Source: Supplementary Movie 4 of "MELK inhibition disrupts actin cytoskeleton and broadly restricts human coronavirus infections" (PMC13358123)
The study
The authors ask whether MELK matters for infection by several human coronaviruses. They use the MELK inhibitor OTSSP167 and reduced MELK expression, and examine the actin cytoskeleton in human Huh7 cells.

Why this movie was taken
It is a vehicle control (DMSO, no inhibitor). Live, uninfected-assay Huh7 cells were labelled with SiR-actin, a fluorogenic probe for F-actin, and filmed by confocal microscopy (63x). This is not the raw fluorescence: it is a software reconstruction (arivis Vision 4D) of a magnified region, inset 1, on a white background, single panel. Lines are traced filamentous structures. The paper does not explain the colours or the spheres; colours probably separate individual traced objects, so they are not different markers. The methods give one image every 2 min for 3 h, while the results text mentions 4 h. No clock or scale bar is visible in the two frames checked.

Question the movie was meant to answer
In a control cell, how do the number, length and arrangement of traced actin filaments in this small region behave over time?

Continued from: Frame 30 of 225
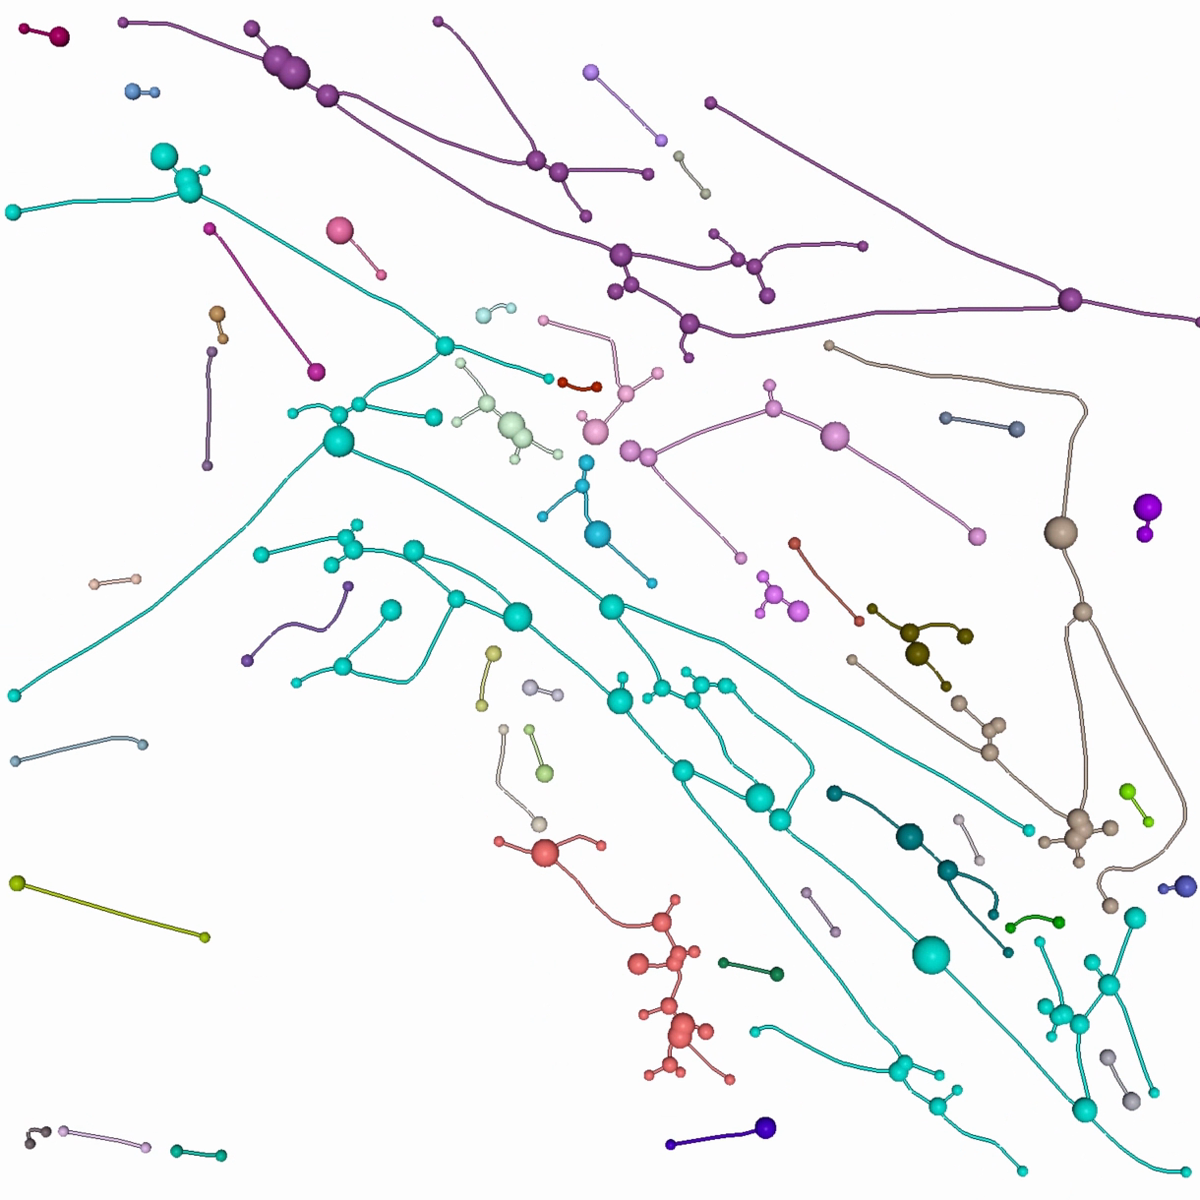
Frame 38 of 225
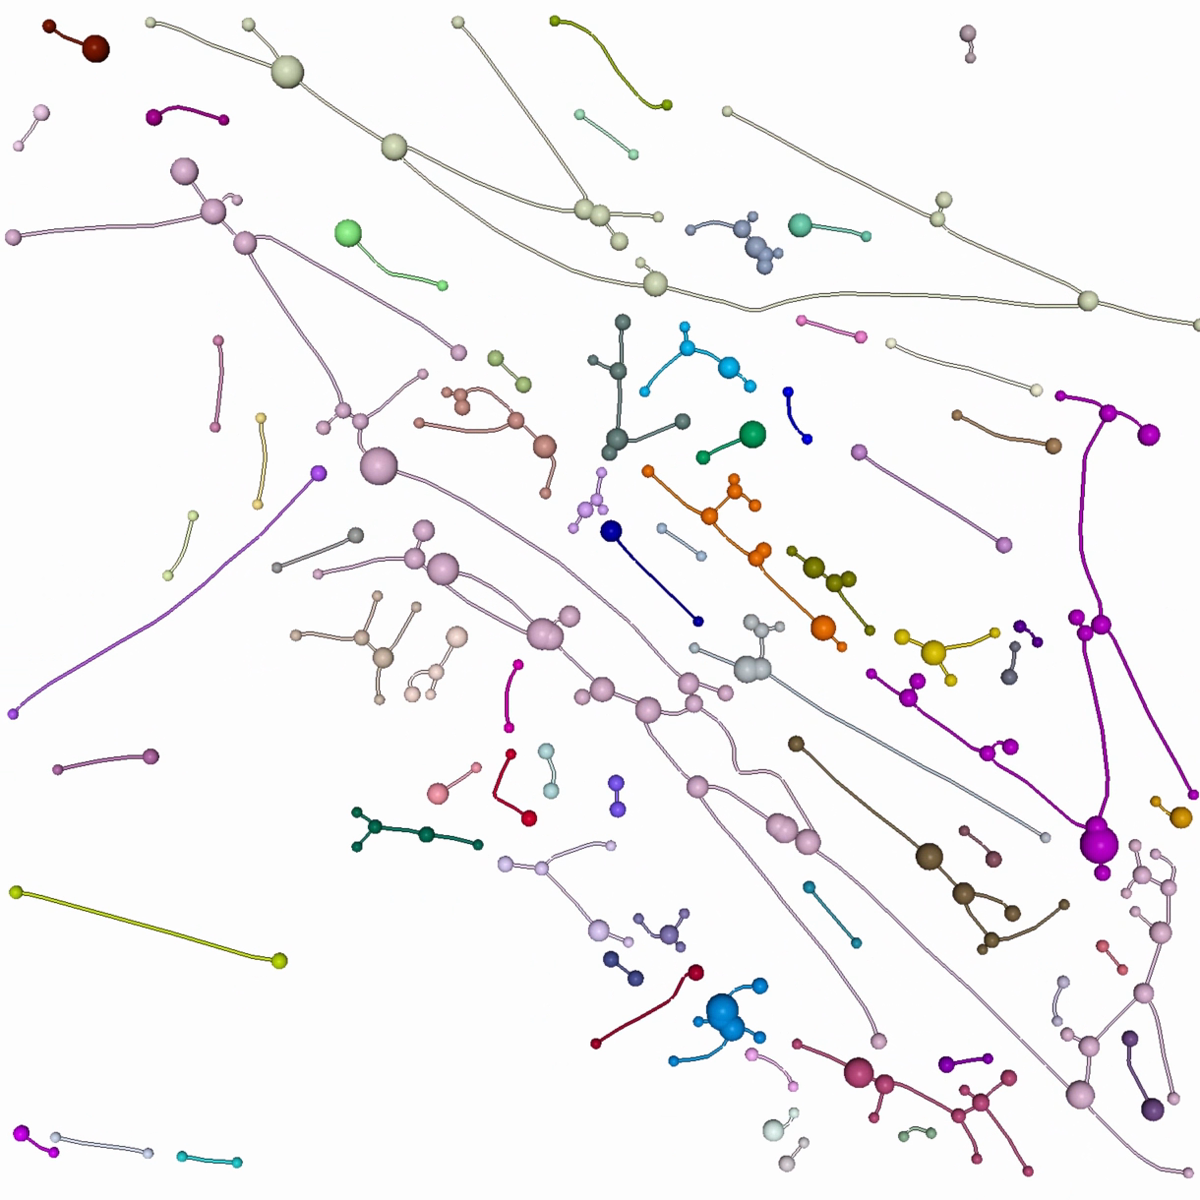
The bright cell keeps its upper stress fibres nearly unchanged while bundles in the central array change traced partners. The upper forks still advance farther than the flank junction; the whole field drifts by about 0.5 µm, so only the excess could be flow or zipping. The uppermost long bundle now holds its length, so the shortening I described has stopped.

A long inner bundle separates midway: its near half stays with the bundle below, while its far half becomes isolated and remains so. The new ends overlap side by side instead of pulling apart, which argues against tension failure and suggests neighbouring bundles previously traced as one. The array's far-side arm also detaches without recoil, while a formerly isolated steep fibre joins the array higher up, shifting a branch point abruptly.

On the far side, where a dimmer neighbouring cell lies, one isolated fibre lengthens progressively by about 40%. Its free end moves about 1.8 µm, more than three times the drift, so sliding in from beyond the cropped edge cannot account for it. Its SiR-actin signal also rises along its length during this period. Actin assembly or recruitment into this bundle is therefore likely, though a dim end crossing the tracing threshold contributes.

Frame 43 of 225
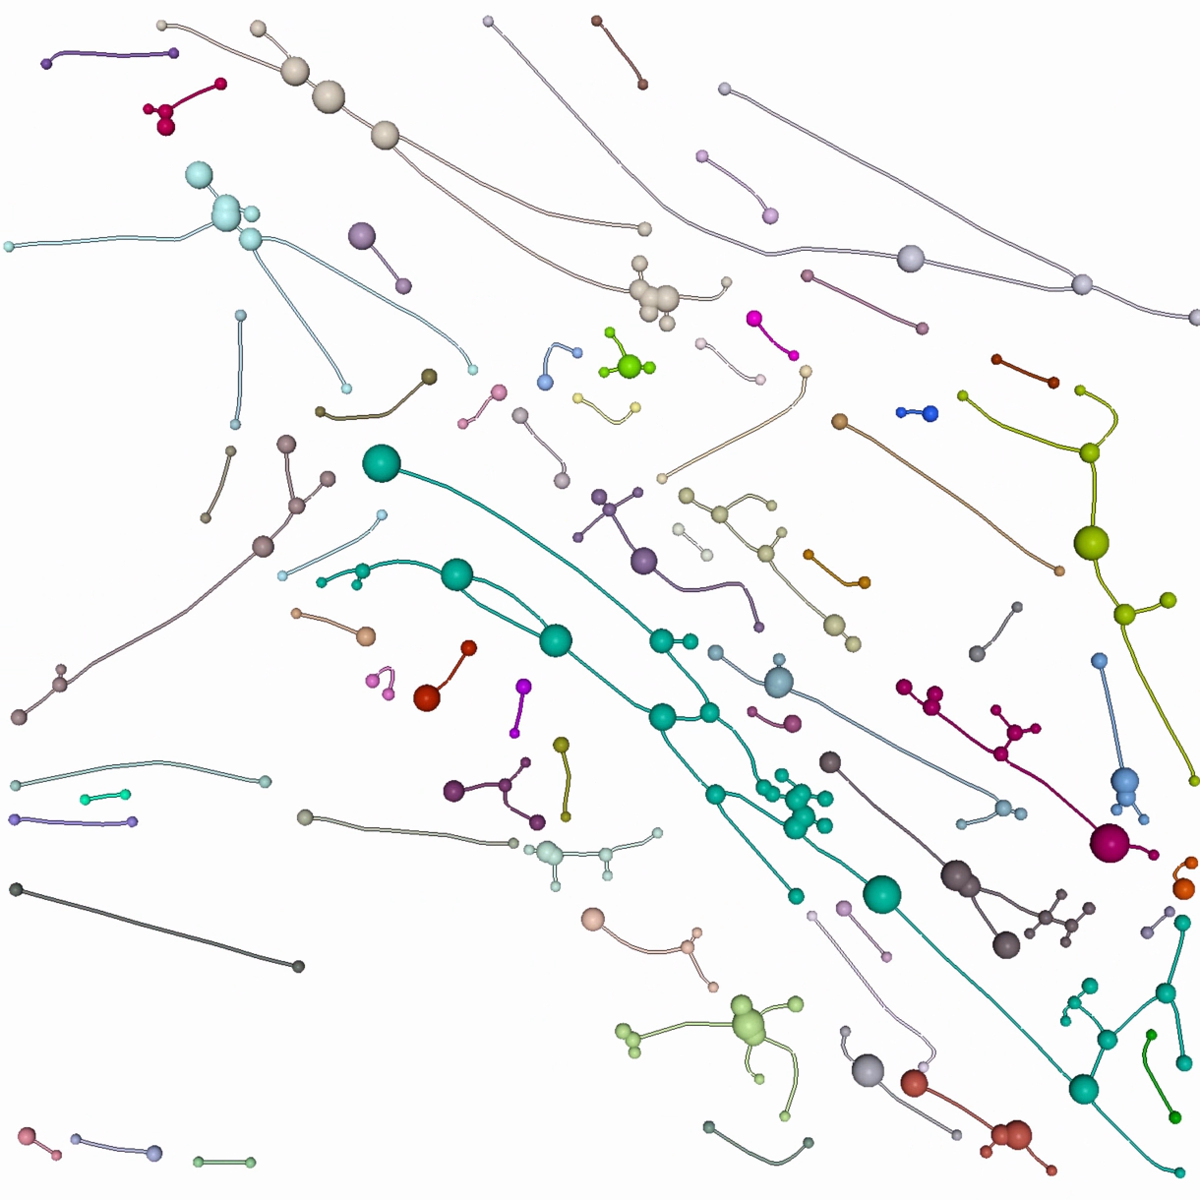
The cell keeps its main stress fibres while its upper bundles change partners. The steep fibre that entered the upper fork network now runs smoothly into the bundle reaching the flank, leaving the forked fibres separate. Their loose end does not retreat, so this looks more like neighbouring bundles being joined differently, in the cell or by the tracing, than tension failure. The upper forks no longer advance together: one edges forward while the other slips back, which weakens the case for steady flow there. The central forks still advance as the lower flank junction holds nearly still, so zipping or local flow remains possible.

On the flank, the inner steep bundle loses both its upper and lower links late in the interval but stays in place, so the junction I called persistent was not permanent.

On the far side, the lengthening fibre extends further, then partly shortens. Two neighbouring shallow-angle fibres become longer, one lastingly. Assembly, end-to-end joining or brighter SiR-actin signal could explain this.

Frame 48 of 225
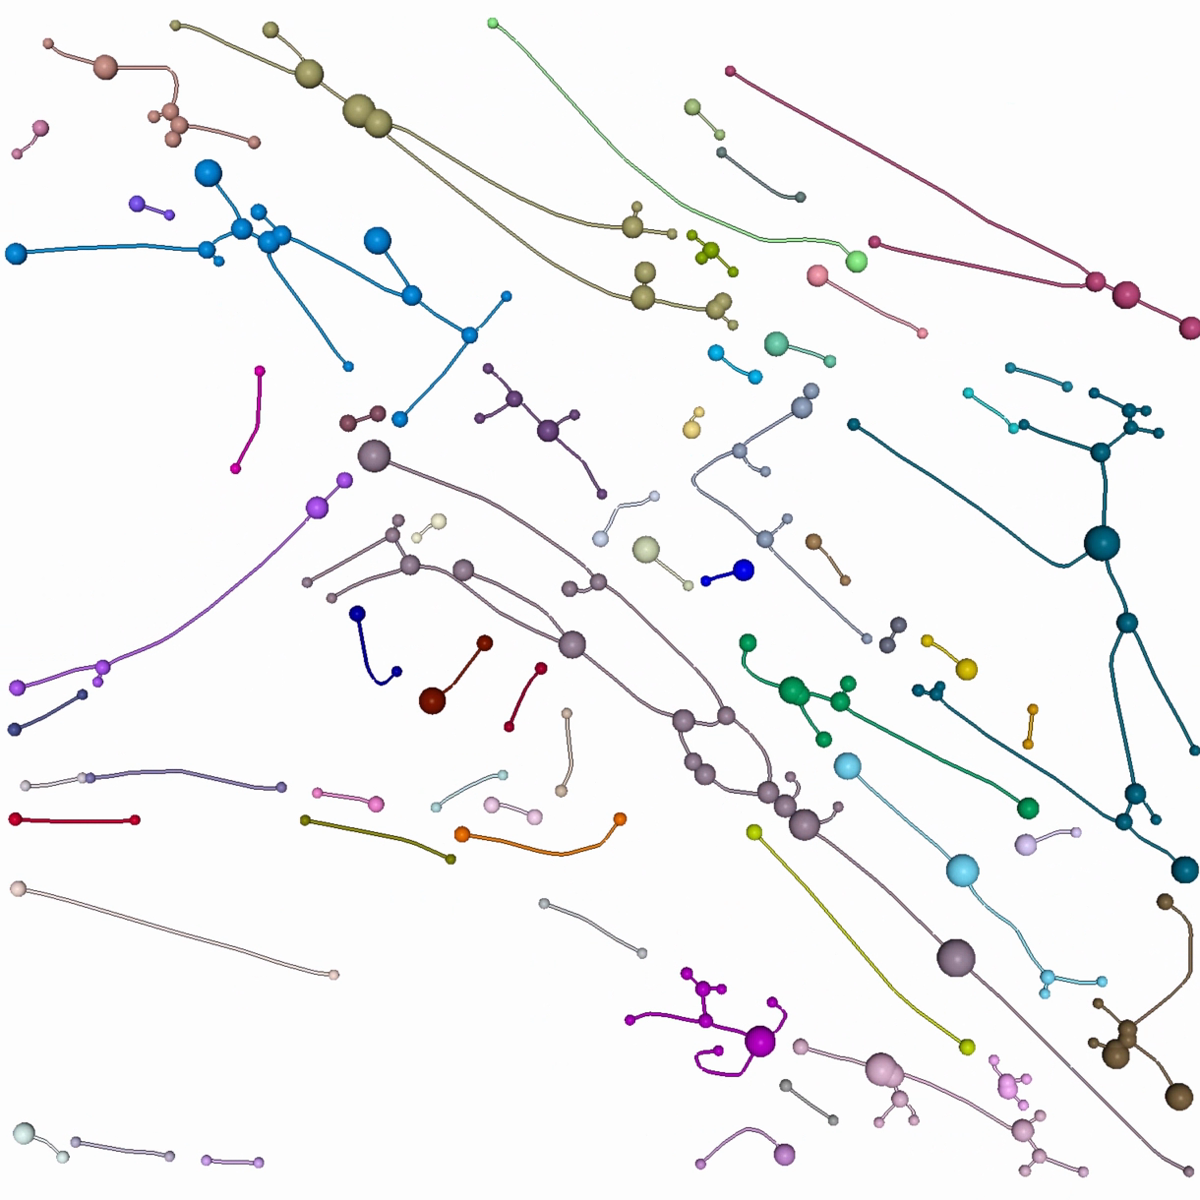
The cell keeps its tensed-looking array while its traced attachments to the flank shift upward. The lowest main bundle loses its drawn junction with the lower flank late in the interval, but the fluorescence of the same region shows that fork bright and unbroken on either side of this moment. The bundle has therefore not detached; the tracing has failed at the branch. Higher up, the inner steep bundle regains its upper link and later joins a bundle from the array, and a formerly isolated fibre joins the flank lastingly. Real contacts or brighter SiR-actin signal could explain both.

Below the array, two in-line pieces become one long fibre, which then separates from the array. This suggests bridging of a gap more than new growth. The central forks advance only slightly farther than the flank, then nearly stop, weakening the case for continuous zipping.

On the far side, in the neighbouring cell, a long isolated fibre lengthens steadily by about a tenth. Its free end advances about 0.8 µm, against roughly 0.2 µm of sample drift, so modest assembly is more likely than sliding in from outside the crop.

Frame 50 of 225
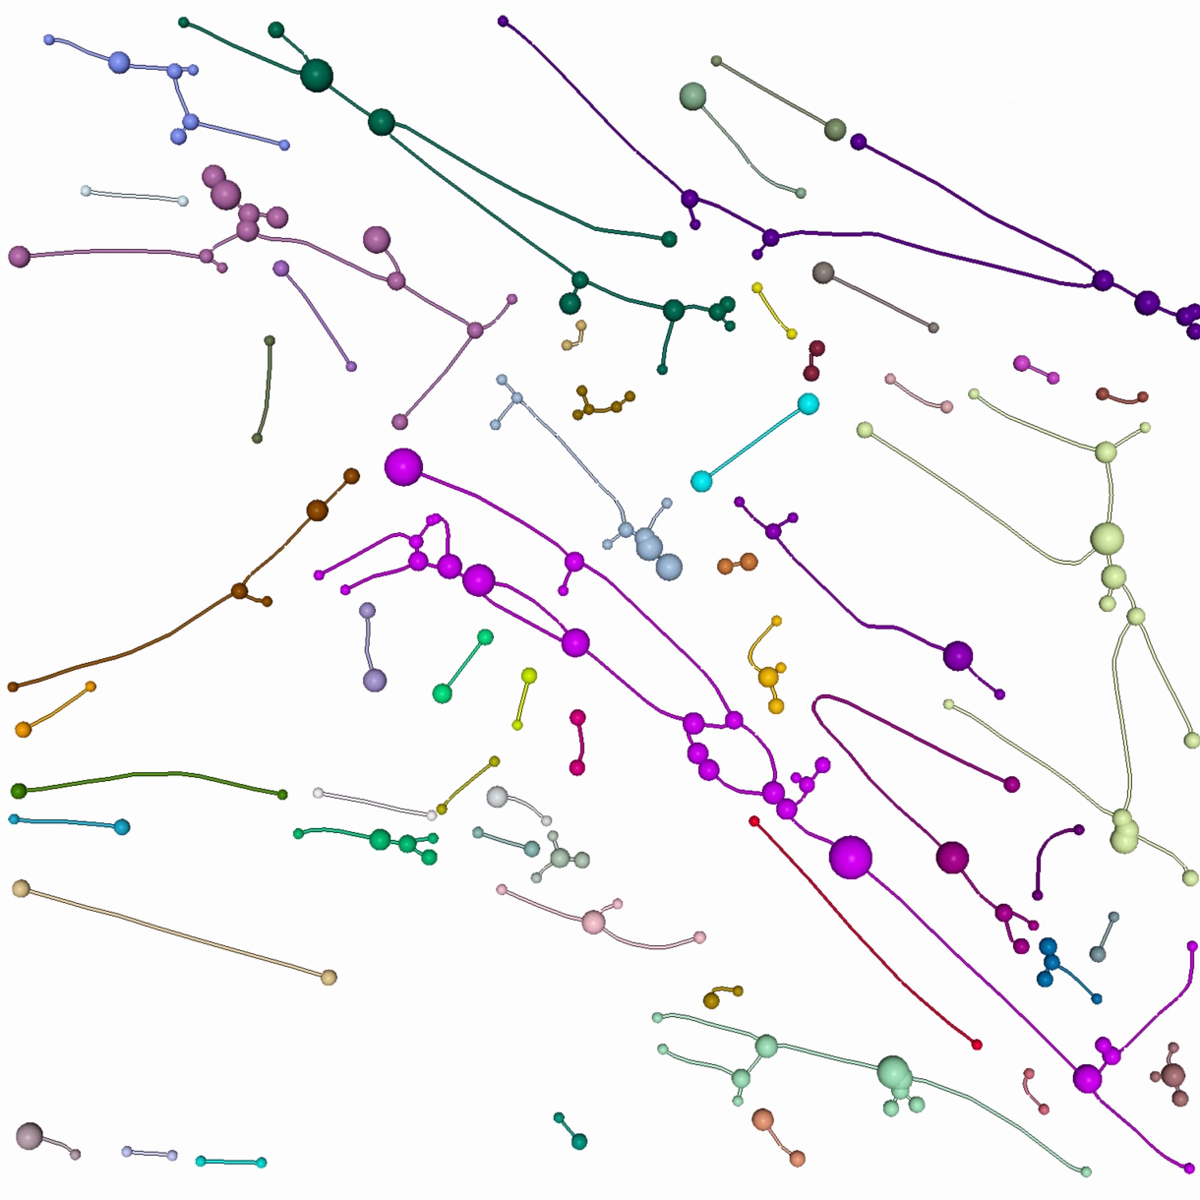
The cell keeps its bundles in place while many in-line pieces are rejoined within a single 2 min acquisition, a speed and breadth that favour trace gaps opening and closing over wholesale actin assembly. The lowest main bundle regains its lower flank junction, where the fluorescence forms a thick, continuous fork; this contact is robust and only its tracing was interrupted. Near the top, a long isolated fibre joins the lower arm of the flank fork, while the straight upper arm splits with its two ends still facing across a small gap, again without recoil.

Two neighbouring bundles beside the flank are now traced as one hairpin. A tensed stress fibre would hardly fold that sharply, so the tracing has probably linked adjacent ends. Nearby, a sharply bent fibre divides, and its lower half instead continues into an in-line piece, a path more plausible for a tensed bundle.

The central forks move little, and the lengthening far-side fibre no longer extends, so neither zipping nor growth gains support.

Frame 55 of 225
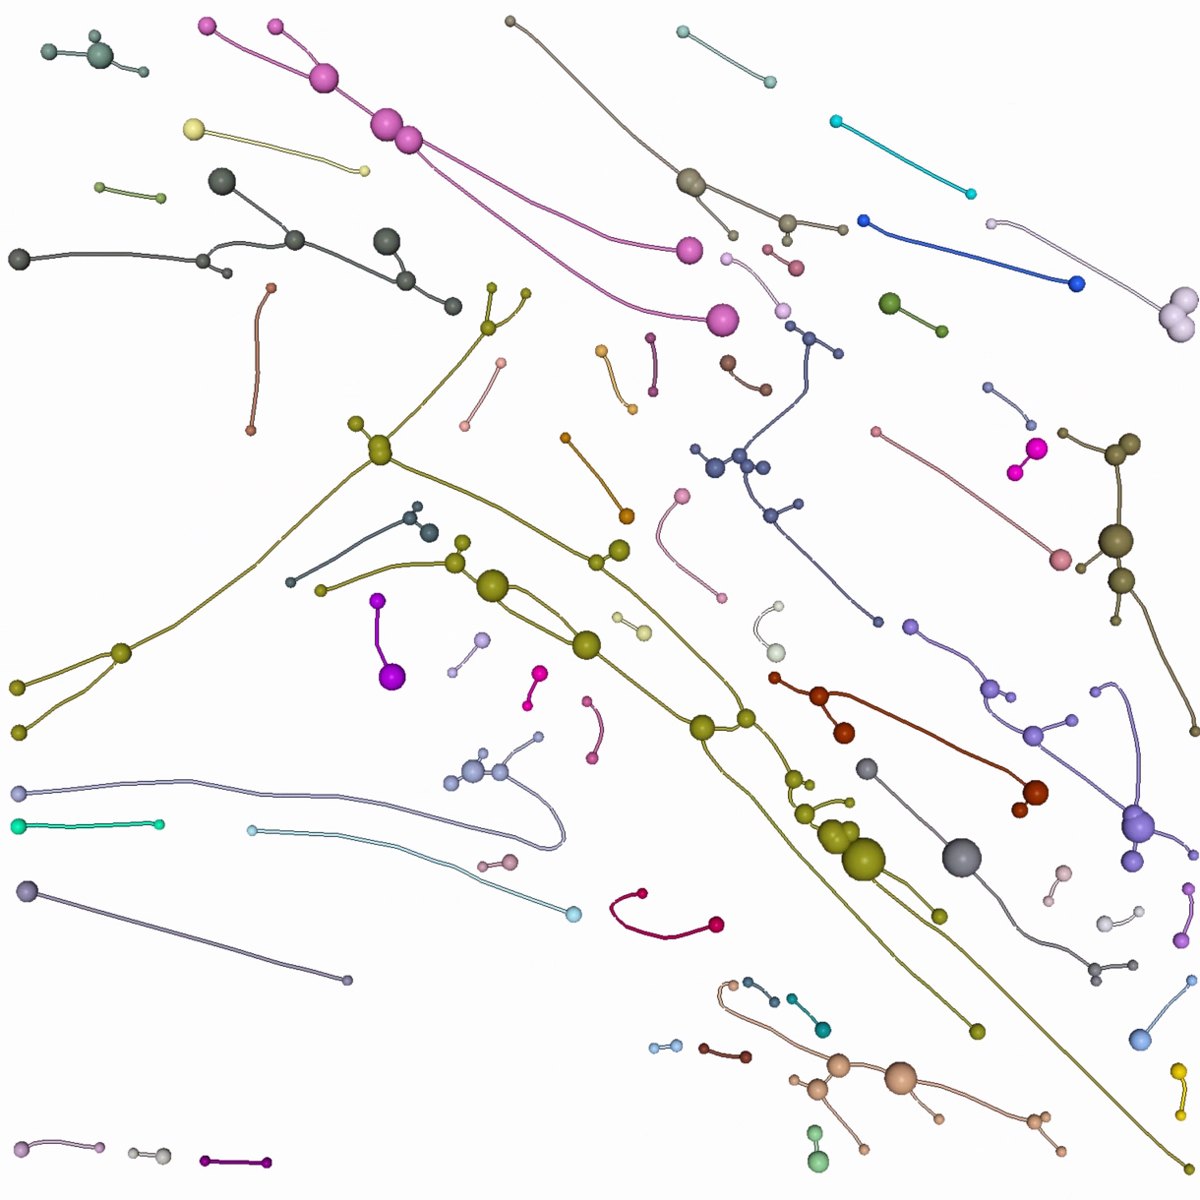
The cell's actin array moves toward the flank almost as one. Central forks, upper forks and flank junctions advance by similar small amounts, and the other cells in the field shift by a similar 0.2 µm, so this is residual sample drift and not local zipping or migration.

Within it, one change builds in steps. The isolated fibre beside the lowest main bundle first extends at its inner end, then joins the lower central bundle, which no longer loops back to its neighbour. Its other end stays put, so this is probably an exchange of partners, though a brighter gap would look similar. The far-side arm also rejoins the array and stays joined, so its earlier detachment was reversible.

The hairpin resolves into two separate bundles, supporting a tracing link. The lower flank contact is not traced, yet its fluorescence remains a clear fork at about this time. The topmost fork breaks abruptly into aligned pieces without recoil, while its two arms are still visible in the fluorescence. On the far side, one fibre roughly doubles by suddenly joining an in-line neighbour, too abruptly for growth at its tip.

